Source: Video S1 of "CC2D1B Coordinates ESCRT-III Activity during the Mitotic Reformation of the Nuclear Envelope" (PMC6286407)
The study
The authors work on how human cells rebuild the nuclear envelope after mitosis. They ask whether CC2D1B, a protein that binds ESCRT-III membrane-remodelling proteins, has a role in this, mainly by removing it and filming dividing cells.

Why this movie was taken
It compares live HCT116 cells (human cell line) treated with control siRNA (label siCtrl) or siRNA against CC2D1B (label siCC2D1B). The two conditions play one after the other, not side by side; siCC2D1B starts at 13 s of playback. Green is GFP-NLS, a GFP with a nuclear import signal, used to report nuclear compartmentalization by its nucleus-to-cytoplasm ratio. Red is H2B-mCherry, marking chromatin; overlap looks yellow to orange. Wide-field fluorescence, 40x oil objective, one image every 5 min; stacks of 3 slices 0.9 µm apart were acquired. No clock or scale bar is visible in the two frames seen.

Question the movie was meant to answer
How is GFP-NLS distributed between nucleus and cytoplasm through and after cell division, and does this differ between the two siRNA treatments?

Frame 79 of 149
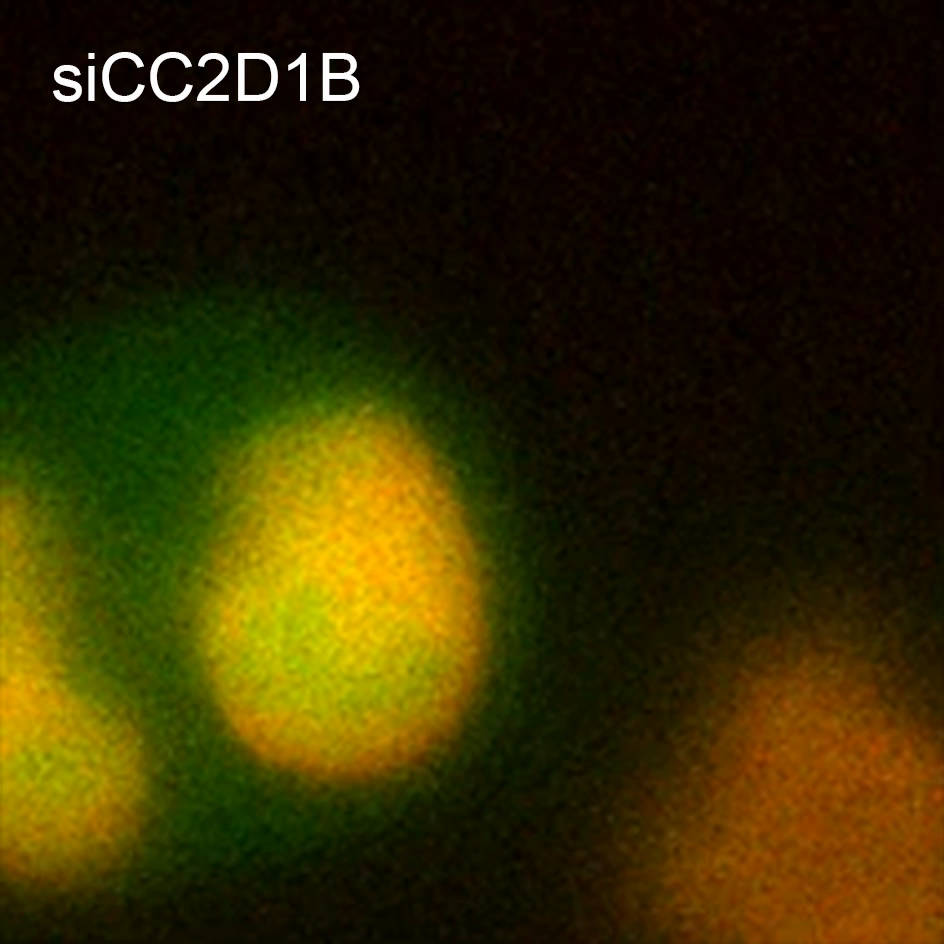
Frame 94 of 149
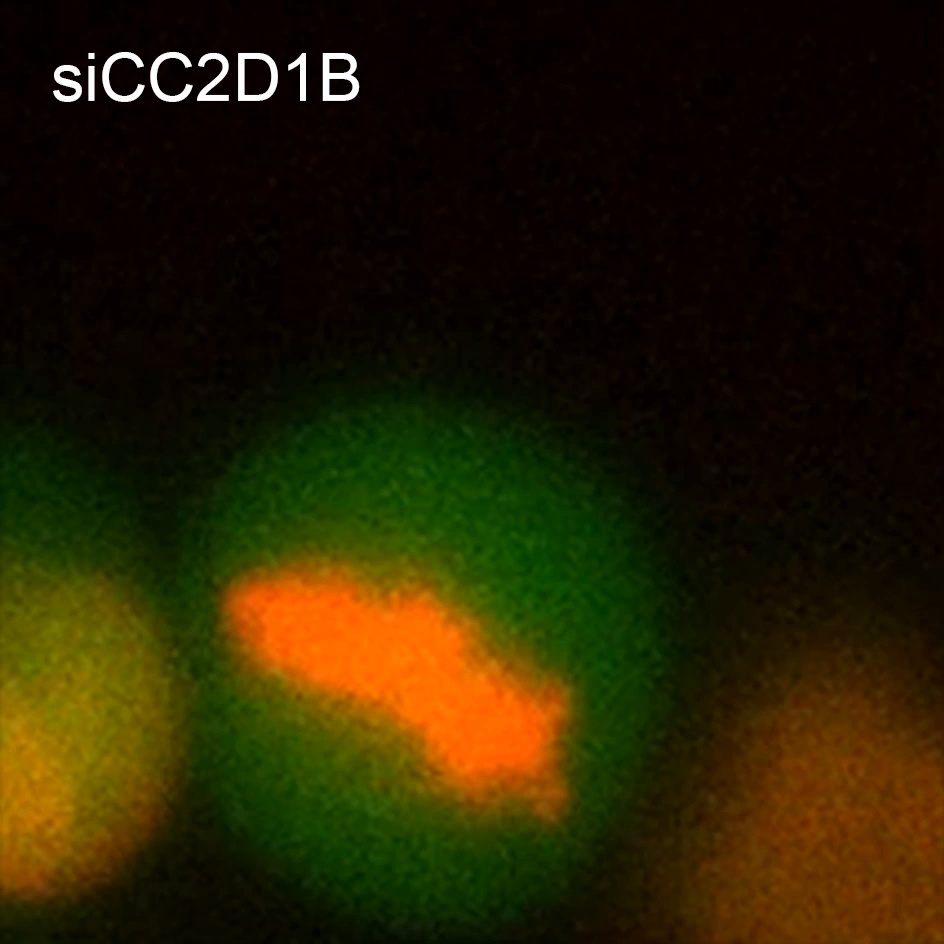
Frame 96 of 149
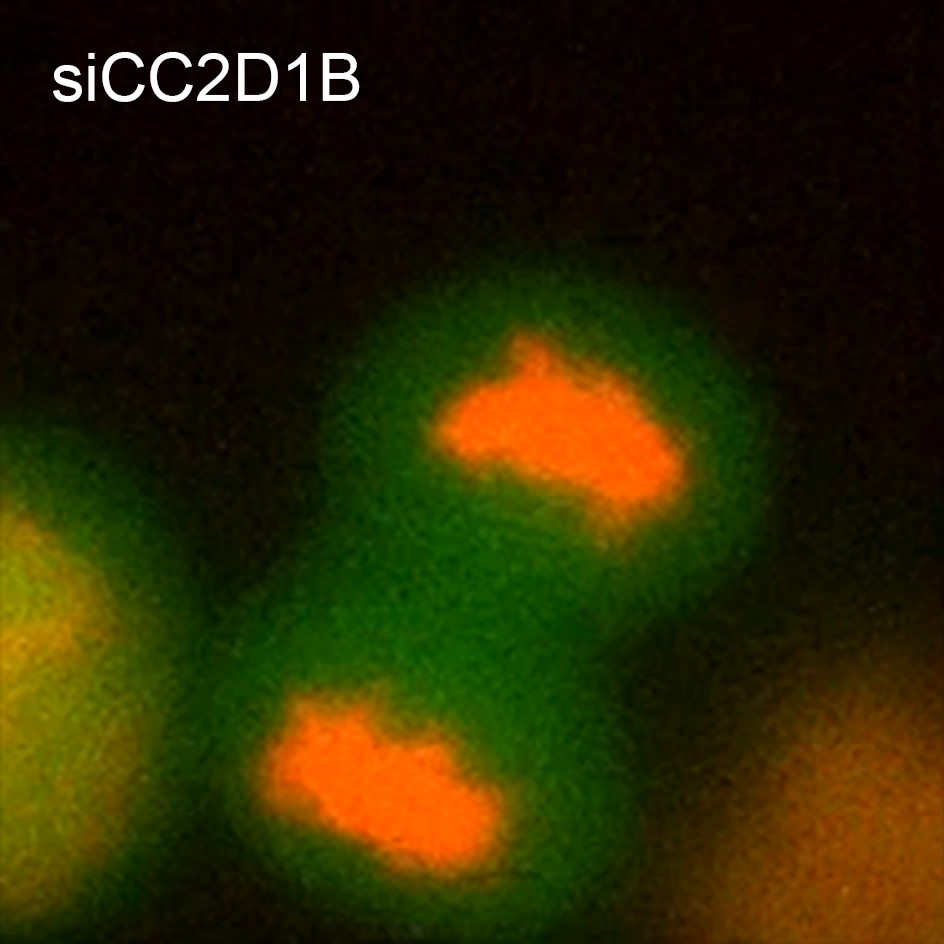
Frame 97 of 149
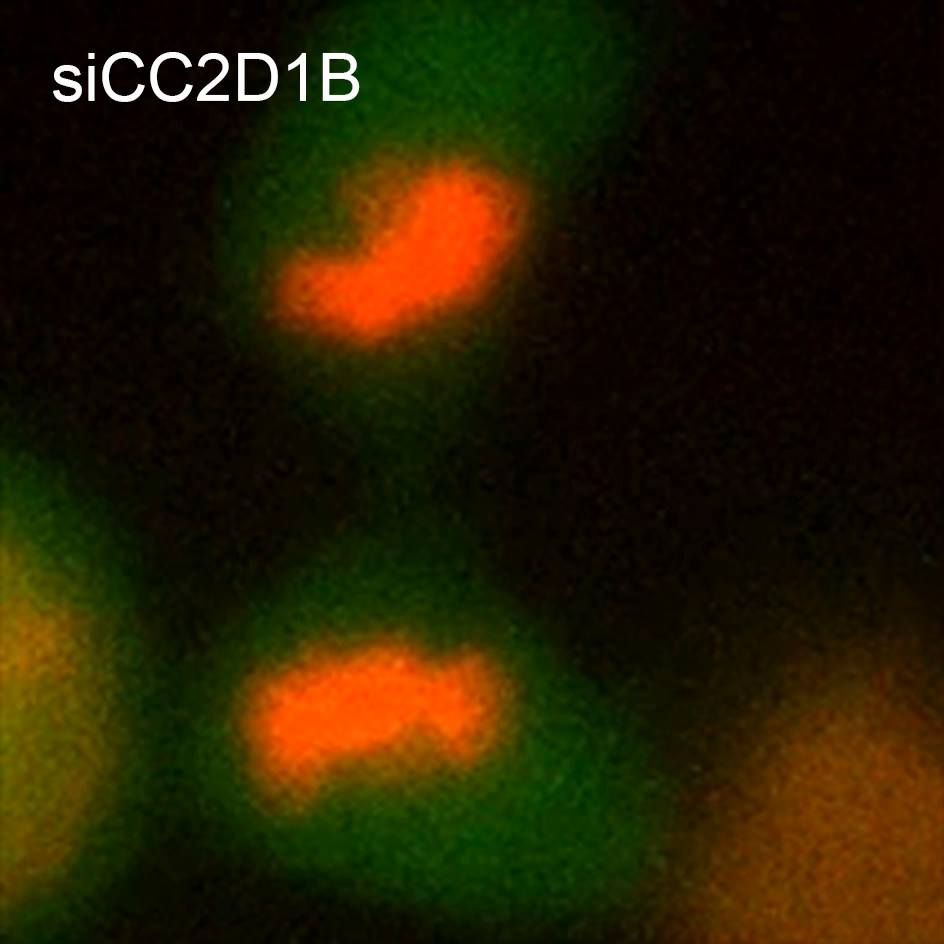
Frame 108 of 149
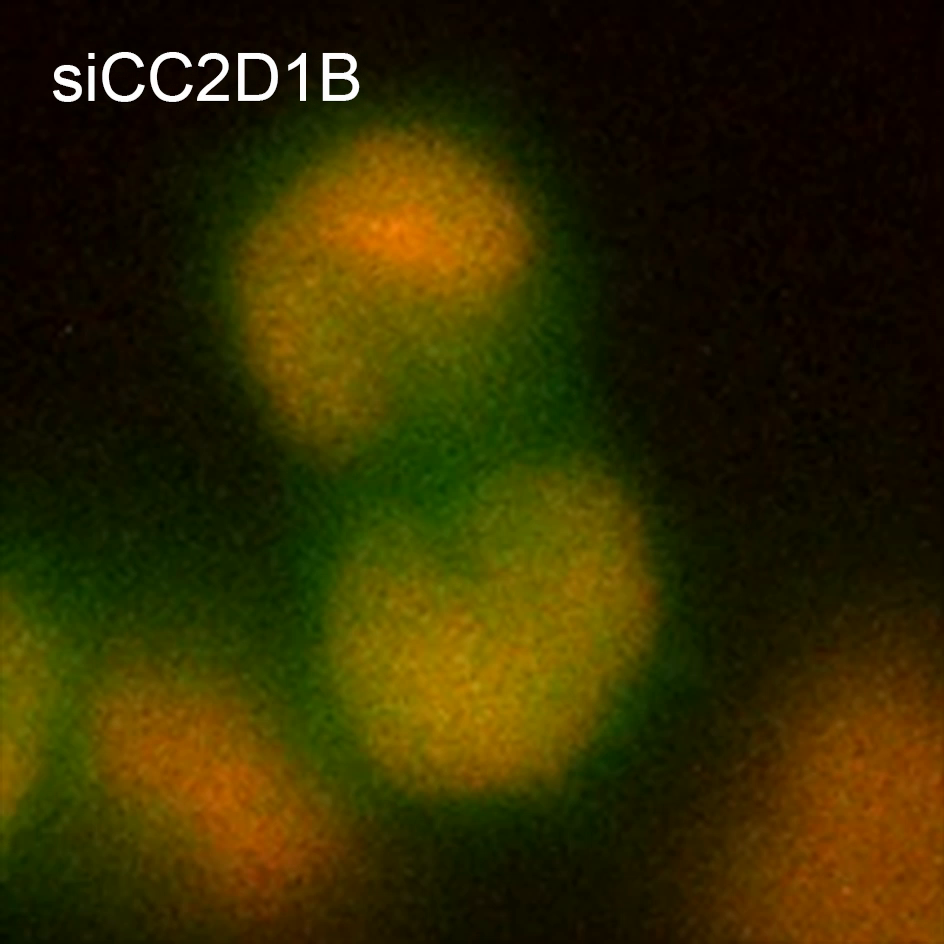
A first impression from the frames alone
Re-forming depleted nuclei pass through a ring with a reporter-filled, chromatin-poor centre. Frames: H2B-mCherry forms a rim around a weaker centre in both daughters at frame 98. At frame 102 one daughter has a distinct H2B-poor hollow containing GFP-NLS at about cytoplasmic level, which opens into a crescent by frame 106. The sampled control daughters bend or notch but show no comparable closed hollow. Established: envelope closes last where spindle microtubules cross the chromatin disc, and ESCRT-III acts with microtubule severing there. Inference: spindle fibres or a centrosome persisting in the disc core could hold this channel open, giving a visible site of delayed sealing.

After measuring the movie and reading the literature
The nuclear ring is probably a turning cup
In one of two newborn nuclei lacking CC2D1B, the DNA looks like a ring for about ten minutes, most likely because a cup-shaped nucleus is briefly seen almost face-on as it rolls, although the film has no depth information to prove this.

This movie cannot show depth, microtubules or the nuclear envelope, so no cause of the ring can be proved from it. What follows concerns one ring in one of two depleted daughters.

Right after division, the chromatin of each daughter is a curved disc whose concave side usually holds the centrosome and its microtubules (established knowledge). The first reader saw depleted daughters pass through a ring with a chromatin-poor centre and proposed a channel held open by spindle fibres.

The ring is real but narrower than stated. In the upper depleted daughter an enclosed hollow is about 33% dimmer than its rim at frame 101 and survives heavy smoothing. At 102 one wall is nearly three times brighter than the other, and by 103 it is a crescent: about two frames, ten minutes. The lower daughter makes no comparable ring, and neither has one at frame 98. No control dip exceeded 0.16, though frame 102 alone barely beats that. Reporter in the hollow could be near cytoplasmic level, but colour overlap and blur prevent a measurement.

Two measurements favour a turning cup. The concavity faces left at 97-99, is enclosed at 101, faces right at 102-105, then swings to face the sister by 108-110. The outline swells from 38,000 to 68,000 pixels at 101 and shrinks to 50,000, while the sister's does not peak. A disc rolling through face-on view would do both. Against this, the side walls at 101 are nearly equal, and a second concavity replacing the first could also change sides. Control nuclei likewise end with notches facing the sister. They look shallower later, but at frames 17-20 they are as deep, and a control daughter in another movie forms a deep arch. Whether depletion deepens the cup is therefore untested.

None of five other movies showed the ring, but most stop too early or view discs edge-on, so absence means little. The tubulin movie shows bundles persisting in one CC2D1B-depleted cell.

The paper appears to print this nucleus in Fig 1F at 30 min without remark. It reports misshapen nuclei, slower loss of nuclear tubulin and microtubule tunnels with deep invaginations. Doughnut telophases around persistent asters are published for TPX2 excess. The shape and its suggested cause are thus of a known kind, and delayed sealing at this ring is not supported. Fast 3D imaging of chromatin, tubulin and envelope in many cells would settle whether the cup is pierced.

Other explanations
1. True through-hole or torus around persistent spindle microtubules or the aster, about 20%. For: after CC2D1B siRNA nuclear tubulin falls more slowly (Fig 6H), bundles persist in mmc17 (1 siCC2D1B cell), transnuclear tunnels rise from 6% to 17.39%, doughnut telophases around asters are published, and the walls at 101 are nearly equal. Against: published tunnels are thin, this hollow is broad, it exists only while the notch changes side, and it is seen in 1 of 2 daughters. Needed test: tubulin with chromatin in 3D; cannot be run.
2. A visible site of delayed envelope sealing, as proposed, about 5%. Reporter in the hollow is equally expected of cytoplasm inside a cup. Needed tests: an envelope marker, and ring duration against import delay in many cells; neither can be run (1 ring).
3. Noise, nucleolus or focus artefact, under 5%. Depth survives sigma 14 smoothing, and the hollow runs on into the crescent.
4. Ordinary geometry with no depletion effect. Compatible with the best explanation and not excluded: a control daughter in mmc16 forms a deep arch, but no control cup was caught face-on.

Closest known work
PMC7072206 (opened at matching passages), the nearest: TPX2 overexpression in RPE-1 gives telophases with decondensing chromosomes in a doughnut around astral microtubules (about 10-20%), doughnut-shaped interphase nuclei often with centrosomes inside, and lamin B1 closing around persisting microtubules. Same: ring-shaped chromatin arising in telophase; persistent microtubules as proposed cause. Different: perturbation and cell line; their rings are counted and shown with tubulin and lamin, and persist. Left as new here: at most one transient ring-like view after CC2D1B loss, without cause shown.
PMC6286407 (source, opened): persistent microtubules, tunnels and invaginations after CC2D1B loss; no ring described in the passages read.
PMC4350100 (opening only): YB-1 knockdown, detached telophase microtubules, lobulated nuclei.
PMC10822581 (opening only): toroidal nuclei as an instability marker.
Verstraeten 2011, donut-shaped nuclei from a centrosome separation defect: seen only as a reference in PMC7072206, not opened.

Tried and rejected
Unmixing green from red with fixed coefficients (0.25, 0.4) over-subtracts on chromatin, so reporter level in the hollow is left unquantified. Unmasked hole depth gave values above 1 at frames without a nucleus-enclosed dip (98-99, 103-104, and 100 at large sigma); these are background basins, and only 101-102, cross-checked with masked a check, are used. Masked a check skipped frames where nuclei touched others or the border. The half-maximum enclosed hole is strict and misses 102. mmc13 frames 13 and 46 look like rings in both conditions, but are probably two plates separating at anaphase onset, so not counted. Merged objects in a check (frames 44 and 110) and the neighbouring nucleus at frame 21 are left out of the notch comparison. One script failed and was rerun as a check.

